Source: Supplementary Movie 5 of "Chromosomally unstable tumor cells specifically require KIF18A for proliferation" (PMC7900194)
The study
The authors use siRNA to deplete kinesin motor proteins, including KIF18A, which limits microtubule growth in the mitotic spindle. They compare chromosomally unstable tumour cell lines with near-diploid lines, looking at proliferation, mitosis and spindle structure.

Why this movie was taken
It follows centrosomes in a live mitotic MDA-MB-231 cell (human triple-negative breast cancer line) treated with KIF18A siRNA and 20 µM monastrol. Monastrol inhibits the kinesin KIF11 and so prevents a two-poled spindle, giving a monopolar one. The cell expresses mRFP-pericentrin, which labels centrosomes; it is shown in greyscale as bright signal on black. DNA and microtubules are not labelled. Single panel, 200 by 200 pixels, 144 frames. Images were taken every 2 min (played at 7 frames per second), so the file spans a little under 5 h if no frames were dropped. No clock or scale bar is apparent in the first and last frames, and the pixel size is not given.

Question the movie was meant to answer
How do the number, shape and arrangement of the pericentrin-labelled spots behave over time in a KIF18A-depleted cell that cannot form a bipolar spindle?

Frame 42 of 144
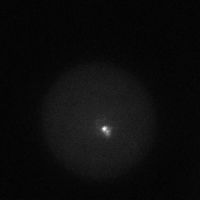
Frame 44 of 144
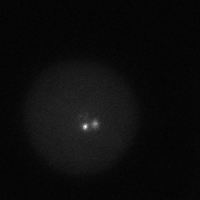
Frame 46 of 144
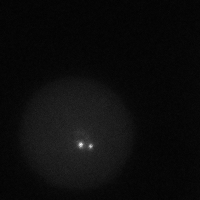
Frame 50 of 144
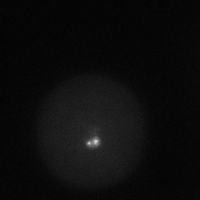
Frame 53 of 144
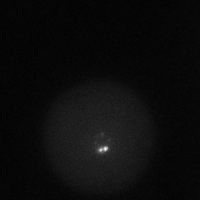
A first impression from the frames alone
A faint pericentrin cage of strands gathers into a short bar that sits opposite the midpoint of the pair. Seen: dim strands and specks form a horseshoe or loop on one side of the pole at frames 53, 54, 58 and 62. By frames 69-83 they are reduced to a short bar or patch, which at frames 78 and 83 lies roughly at the apex of a triangle over the two cores. It stays on that side while the cores close, open and turn. Inference: this may be pericentrin at minus ends of non-centrosomal spindle fibres, satellites, or shed scaffold held by microtubules of both asters. The shortening suggests gathering rather than static debris. The notes describe the arc but not this progressive compaction or its bisecting position.

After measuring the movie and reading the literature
Loose centrosome specks shrink to a bar
In the one filmed cancer cell, lacking the motor KIF18A and blocked from making a two-poled spindle, a faint loop of centrosome-protein specks beside the two centrosomes shrank once, over about 20 minutes, to a short bar holding less than half the signal; whether the specks gathered, tilted or partly dissolved is untested.

This is one cell, one movie and one shrinkage event. The decisive test, a z-stack, cannot be run, and no label shows centrioles, microtubules or endogenous pericentrin. The test for pure gathering came out against it: about 54% of the arc's signal disappears as it shrinks.

A cell without KIF11 activity cannot separate its centrosomes, so they stay as a close pair in one radial microtubule array. The authors use this film to say that centrosomes begin intact and later fragment when KIF18A is depleted. The first reader saw a faint cage beside the pair that progressively gathered into a bar bisecting the pair.

The cage is real. Its mirror position is empty in every frame up to about 83, and two to four specks can be separated on the arc side in most frames.

The shrinkage is real in the image, but it is not progressive. The arc grows up to about frame 60, drops from 227 to 51 pixels by frame 69, then shows no trend. Thirteen of 14 later frames fall below the smallest earlier one at thresholds of 5-12 grey levels. At higher thresholds this fails (6 of 14, then 0 of 14): the dim extended part goes while the brightest part stays. Specks approach one another over frames 65-69, but these are few, dim measurements.

Uniform blur does not explain it: blurring early frames keeps the area and lowers the peak, unlike the bar. Tilt is harder. Across the window, size tracks pair separation as strongly as time. Yet three of four pair openings left the arc about the same size, and width and thickness shrink together. Compound tilt, or loss of the outer specks, remains possible.

The bar lies near the bisector in frames 67-83, when the pair hardly turns. Earlier its bearing is steadier in the image than relative to the pair, although step changes do correlate. Following of the bisector is not established.

I favour, at about 50%, pericentriolar fragments that partly converge and are partly lost. One fixed cell in Fig. 7b with the same treatment has a dim gamma-tubulin patch beside two bright spots, and the brightest microtubule focus lies on it. That is one cell judged by eye. Tethering, the lack of centrioles and the role of KIF18A are untested here, and the transfected reporter could form granules.

The nearest paper opened, PMC5474744, already reports acentriolar fragments in monastrol-arrested RPE1 cells, so arrest alone could produce them. Coalescence of pericentrin clusters is also known. What is left is a single live view of a one-sided group shrinking during arrest. It is modest, and worth a z-stack with centrin and tubulin.

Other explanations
1) A rigid loop tilting in 3D, about 25%. For: the step overlaps a pair opening, pair-length correlation -0.60, signal lost, no later trend. Against: both dimensions shrink; 3 of 4 openings left the arc about the same size; within 43-66 and 67-83 the pair-length relation is weak (rho -0.40, p=0.05; rho +0.12, p=0.66). Compound tilt is not excluded; no test possible without z.
2) Loss or absorption of the outer specks with one remnant and no gathering, about 20%. For: signal falls about 54%; the bright part does not shrink. Against: speck spacing closes over frames 65-69 and the peak is not lower. These are few frames with dim specks.
3) Uniform defocus or another optical artefact, under 5%: simulated blur gives the wrong size and peak, core width is unrelated (rho 0.05).
Identity rival: granules or satellites of overexpressed mRFP-pericentrin. The construct was transfected and pericentrin granules are known. Untested.
Cause rival: prolonged monastrol arrest alone fragments PCM in RPE1; this movie has no control.

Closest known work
Nearest, opened at passages: PMC5474744. Monastrol-arrested RPE1 cells show fragmented PCM with acentriolar fragments, increasing with arrest time. Same: PCM fragments around an Eg5-inhibited pole. Left as new: live shrinkage of a one-sided group of specks during the arrest, in 1 cell.
PMC9307276 (opened): pericentrin-containing clusters coalesce by dynein within about 15 min after nocodazole washout. Same: coalescence and timescale. Differs: interphase, engineered cells.
PMC8349556 (opened): pericentrin granules fuse near centrosomes in late G2/early M; fragment condensates move in by dynein. Differs: not monopolar arrest.
PMC13159102 (opened): HSET clusters CDK5RAP2-PCM foci. Differs: other protein tracked, no monastrol hit.
PMC3226445 (opened): Aurora-A loss fragments pericentrin poles but monastrol prevents it. Contrasts.
PMC4501430 (search abstract only): oocyte MTOCs stretched, fragmented and regrouped. Differs: meiosis without centrioles.

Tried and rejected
Two-Gaussian core fit failed on fused cores. Global-threshold arc mask caught core haze in 72-74 and 84-100, replaced by mirror-side reference. Conserved-signal test failed. Progressive compaction rejected: one step, with growth before it and no trend after. Uniform defocus rejected by simulated blur. Bisector-following not established. Lineage from bar to the later third spot not found. Backgrounds after frame 83 unreliable; no claim rests on them.

